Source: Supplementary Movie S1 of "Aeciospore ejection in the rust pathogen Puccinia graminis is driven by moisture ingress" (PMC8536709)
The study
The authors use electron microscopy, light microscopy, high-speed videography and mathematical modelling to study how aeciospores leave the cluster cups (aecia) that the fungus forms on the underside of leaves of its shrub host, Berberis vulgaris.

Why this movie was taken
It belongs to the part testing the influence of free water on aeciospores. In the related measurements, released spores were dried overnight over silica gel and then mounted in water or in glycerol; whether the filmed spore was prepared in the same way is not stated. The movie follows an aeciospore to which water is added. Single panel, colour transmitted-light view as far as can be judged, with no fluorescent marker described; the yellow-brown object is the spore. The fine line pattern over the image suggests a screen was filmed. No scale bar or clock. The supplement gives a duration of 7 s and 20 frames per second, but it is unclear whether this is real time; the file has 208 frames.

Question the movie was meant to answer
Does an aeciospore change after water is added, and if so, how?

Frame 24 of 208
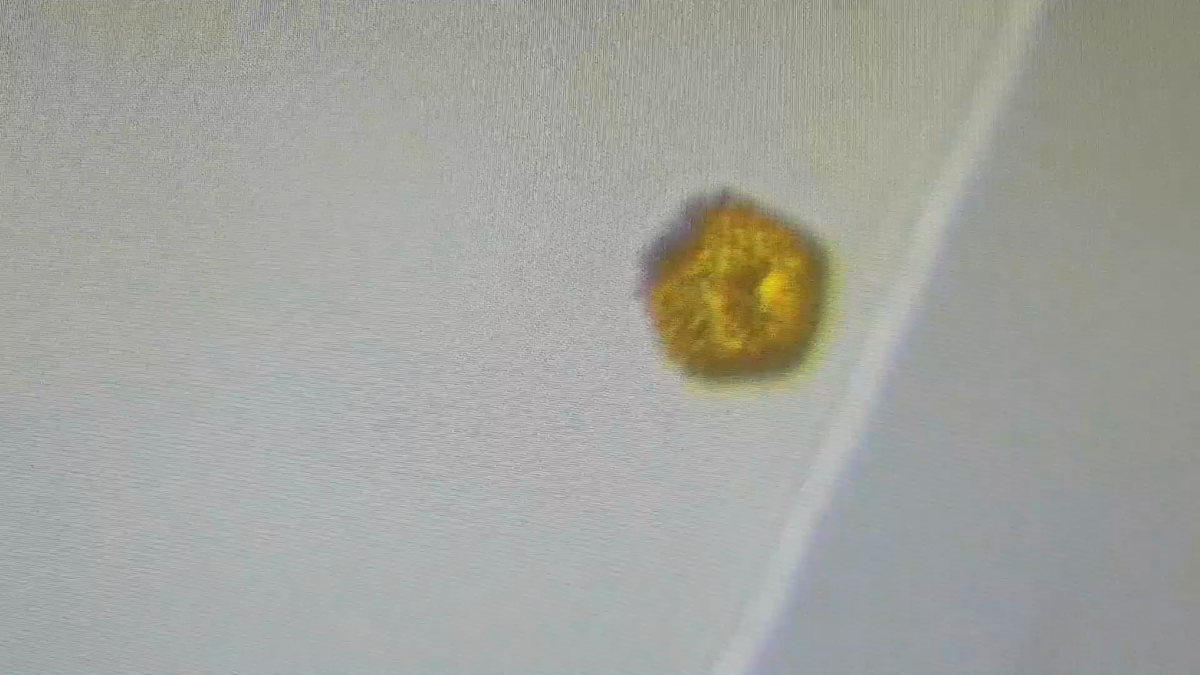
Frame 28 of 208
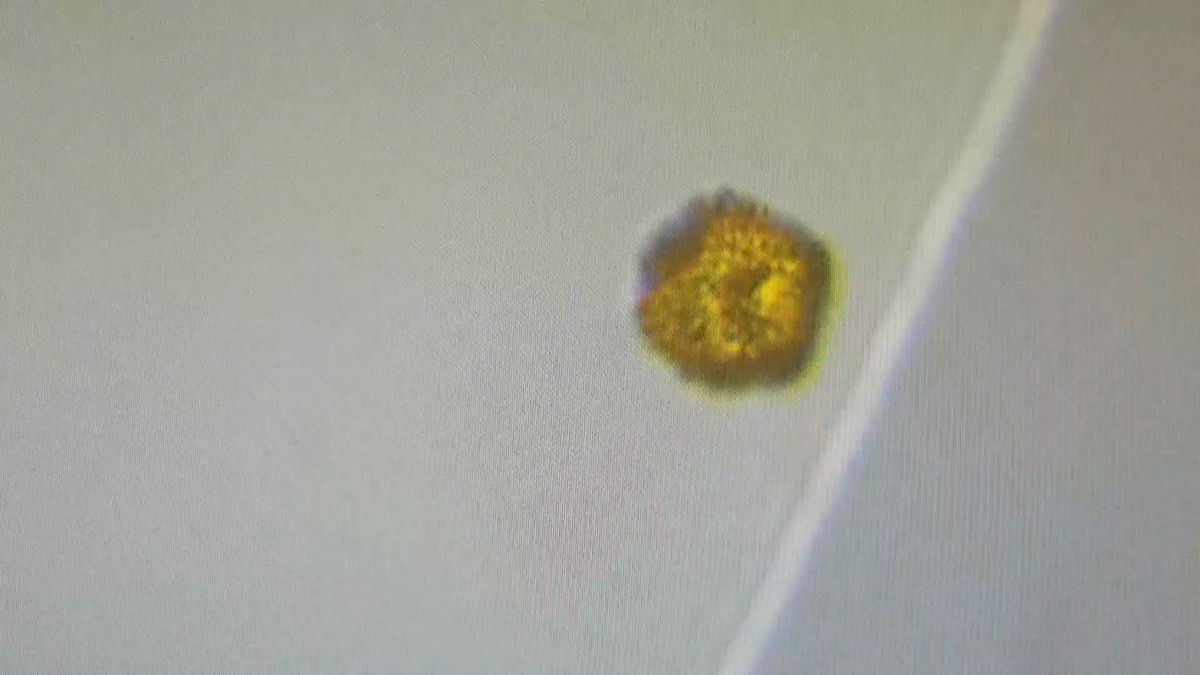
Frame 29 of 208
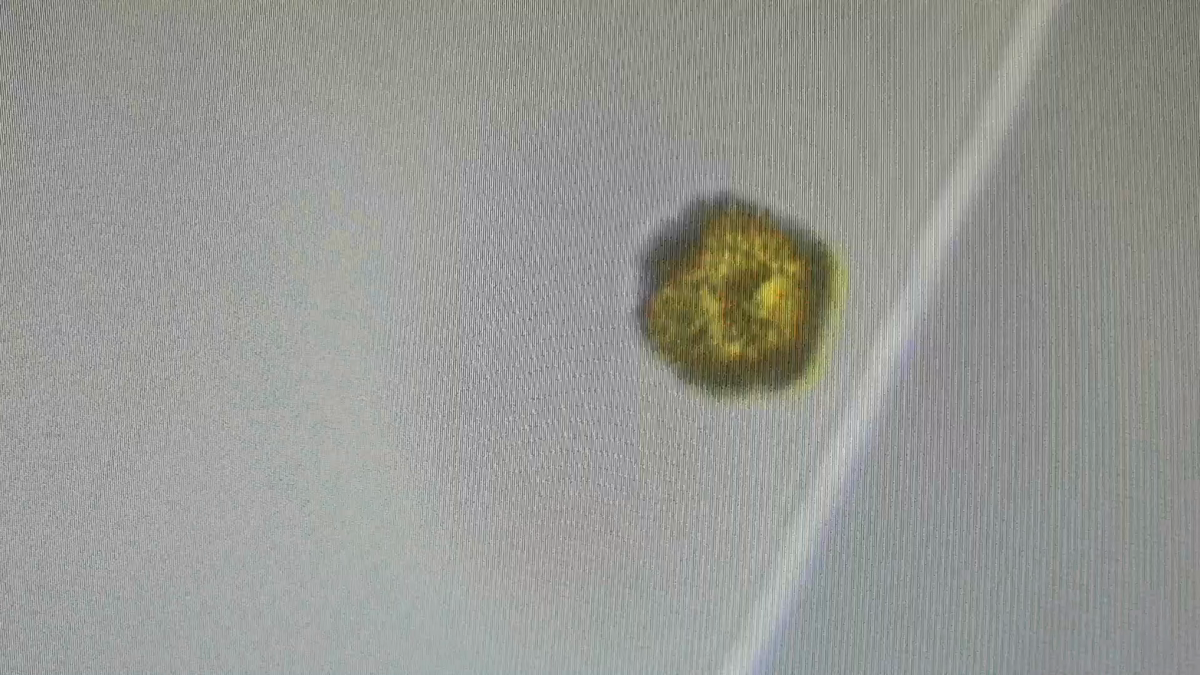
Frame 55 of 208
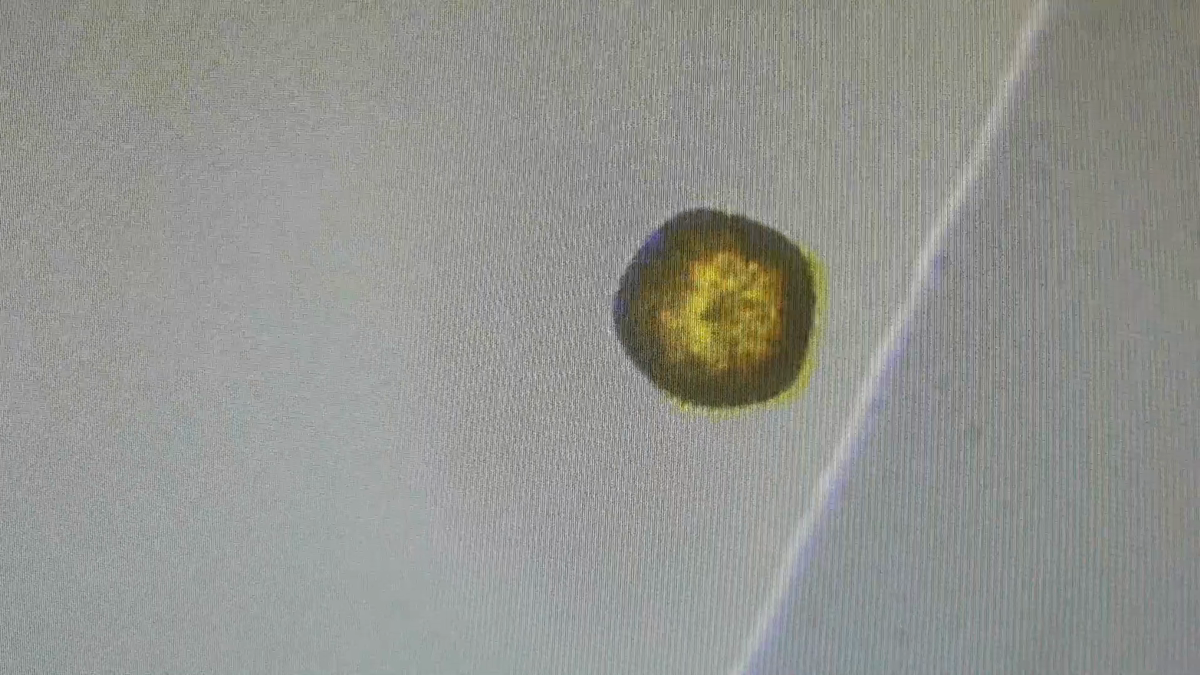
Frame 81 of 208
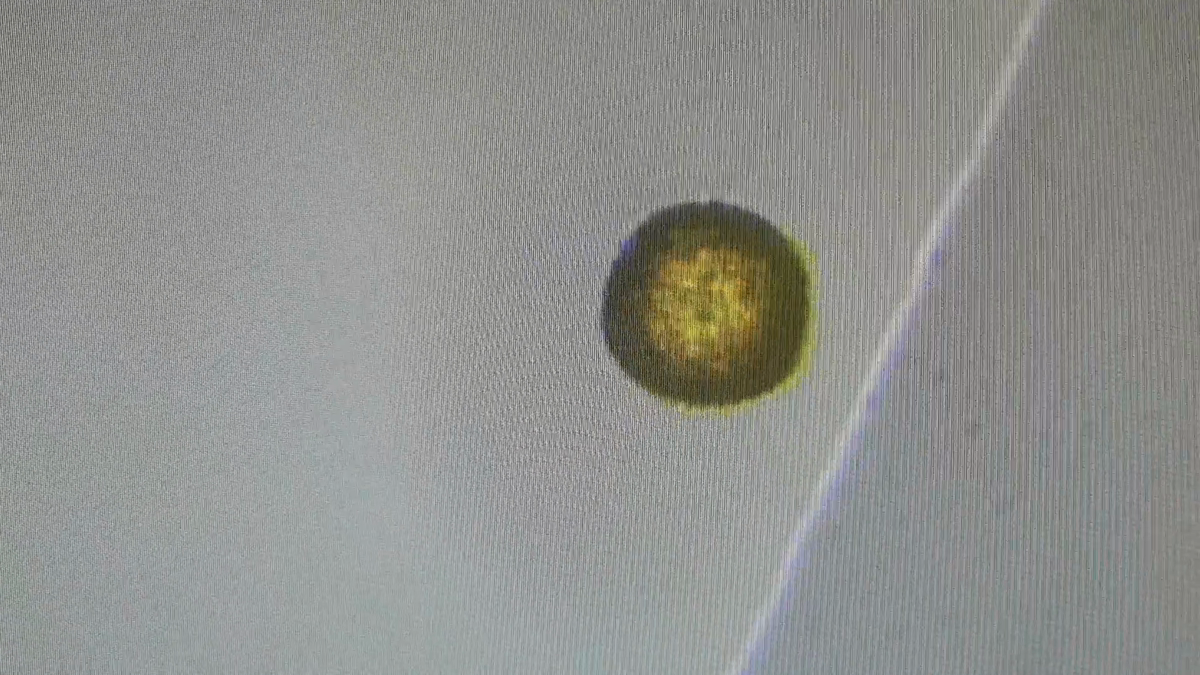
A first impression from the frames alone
The angular spore rounds up and enlarges in a single wetting episode. Seen: a stable, blunt-cornered spore becomes five-sided when the boundary appears, then nearly spherical, ending a little over one-fifth wider than before. From frame 55 the gain is made at steady focus. Established: turgid walled cells tend toward a sphere. Inference: osmotic entry raises turgor and wall soaking may help. This is the movie's main answer. The pre-wetting stability over 22 frames acts as a short within-spore baseline, but wetting itself is inferred.

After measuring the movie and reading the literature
Rust spore rounds up and swells when wetted
In the one stem-rust spore filmed, an angular outline becomes nearly round and about a quarter to a third wider after a bright edge, taken to be that of added water, sweeps into view, as the source paper already reports.

Aeciospores of stem rust are packed into facets inside their cups and are thought to be freed when moisture makes them round up. This movie shows one spore and one wetting event. The tests that would settle the cause, a non-hydrating liquid and 3D imaging, cannot be run on it.

The first reader's central description holds for that one spore. For 22 frames it is stable at 185-191 px, depending on colour channel. A bright straight edge then appears, and by frames 160-178 the spore is 237-241 px, 1.24-1.30 times wider. Aspect ratio falls to about 1.01, and radial non-circularity falls in all three channels. A cruder circularity index hardly changes, because the lines of the filmed screen roughen the edge.

Two details need correction. The spore already has blunt corners in frame 1; the five-sided look at frame 24 comes with a new focal view and a jump of about 20 px. The early size step is mixed with a focus change up to frame 54. The safe figure is 18-19% growth from frames 54-60 to the plateau.

Zoom does not explain it: two specks keep their spacing, with a trend not different from zero. A uniform lens effect is disfavoured, weakly, because central texture enlarges less than the outline. The same result means that even stretching of the visible wall is not shown. Texture matches poorly over frames 90-98, so some turning or refocus there is possible.

The best explanation is hydration of an angular spore, about 90%. That the liquid is water comes from the legend. Turgor, the reader's mechanism, is plausible but untested; wall soaking or rehydrated contents would give the same outline.

The source paper already says this. It cites this movie as an example, titles Fig. 1 with expansion and rounding-off in water, and plots 13.6 um in glycerol against 18.6 um in water, n = 60. That partly supplies the reader's control, but concentrated glycerol draws water out. Fig. 2 and the supplement text contain no measured swelling curve; the raw data files were not available to me.

What is left is the time course. After frame 55 growth is S-shaped, steepest near frame 98, and rounding reaches half at frame 70-86, before diameter at 100-101. This is one spore without a clock, measured from one edge, moving about 50 px relative to the specks. The other two movies cannot test it. The finding is real, expected and already published.

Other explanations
1. Camera or screen zoom. Against: speck spacing flat, lines change under 2%. Under 1% for the main effect; may explain the last 1-2% fall.
2. Focus. For: coincides with the steps at frames 24-54. Against: 18-19% growth at steady focus after 54. But edge steepness in red and grey still declines slowly after 54, from about 0.026 to 0.018, so a small focus share is possible. About 3% as whole cause.
3. Tilt or rolling. For: a jump of about 20 px at frames 22-24 and a further shift of about 50 px from the specks; texture match is poor over frames 90-98 (r 0.49), so some turning or refocus then is possible. Against: width and height both grow, 190 x 194 to 245 x 247 px; texture matches well from 98 on (r 0.84-0.97) while the outline still grows. About 3%.
4. Lens effect of the drop. Specks lie across the line and cannot test it. Against: a uniform lens would enlarge texture and outline equally; over frames 98-122 texture scales by about 1.02, 1.01, 1.00 against outline 1.03, 1.02, 1.01. This is weak: steps are 0.5% and the only positive control was a synthetic 5% zoom. About 3%.
5. Germination swelling. No germ tube seen; timing unknown. Under 1%.

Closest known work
PMC8536709 (opened): same effect, same movie; endpoints on separate spores. Left over: only the time order and S-shaped course in one spore. It cites refs 18 and 19 for rounding-off under high humidity; not opened.
PMC4784744 (opened, passages): Rhizopus delemar spores swell up to 3-fold in acidic glucose but not in water; linked to germination, so a different process.
PMC6242827 (opened, passages): area growth factors 2.4 (sodium-containing) and 1.1 (sodium-free) for fungal spores at 94% humidity; similar passive hydration, no rounding time course seen in the passages read.
PMC2528943 (not opened): fast fungal discharge; search listing only.

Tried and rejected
Area/perimeter circularity: too noisy because of screen lines, replaced by radial harmonics. Red contour thresholds gave missing values before about frame 54 (0.80 level) or frame 30 (0.88 level), and the printed half-times of 55 for the 0.80 level are invalid. Line tracking failed at frames 22 and 180. Exponential growth rejected for a sigmoid. Late shrinkage dropped as within scale uncertainty. My earlier statement that surface texture persists throughout growth was too strong: r is 0.49 over frames 90-98. The earlier half-time range of 81-91 depended on the edge method; the gradient edge gives 70-86. Frame rate unsettled: 208 frames in 7 s would be about 30 per second, not the stated 20.

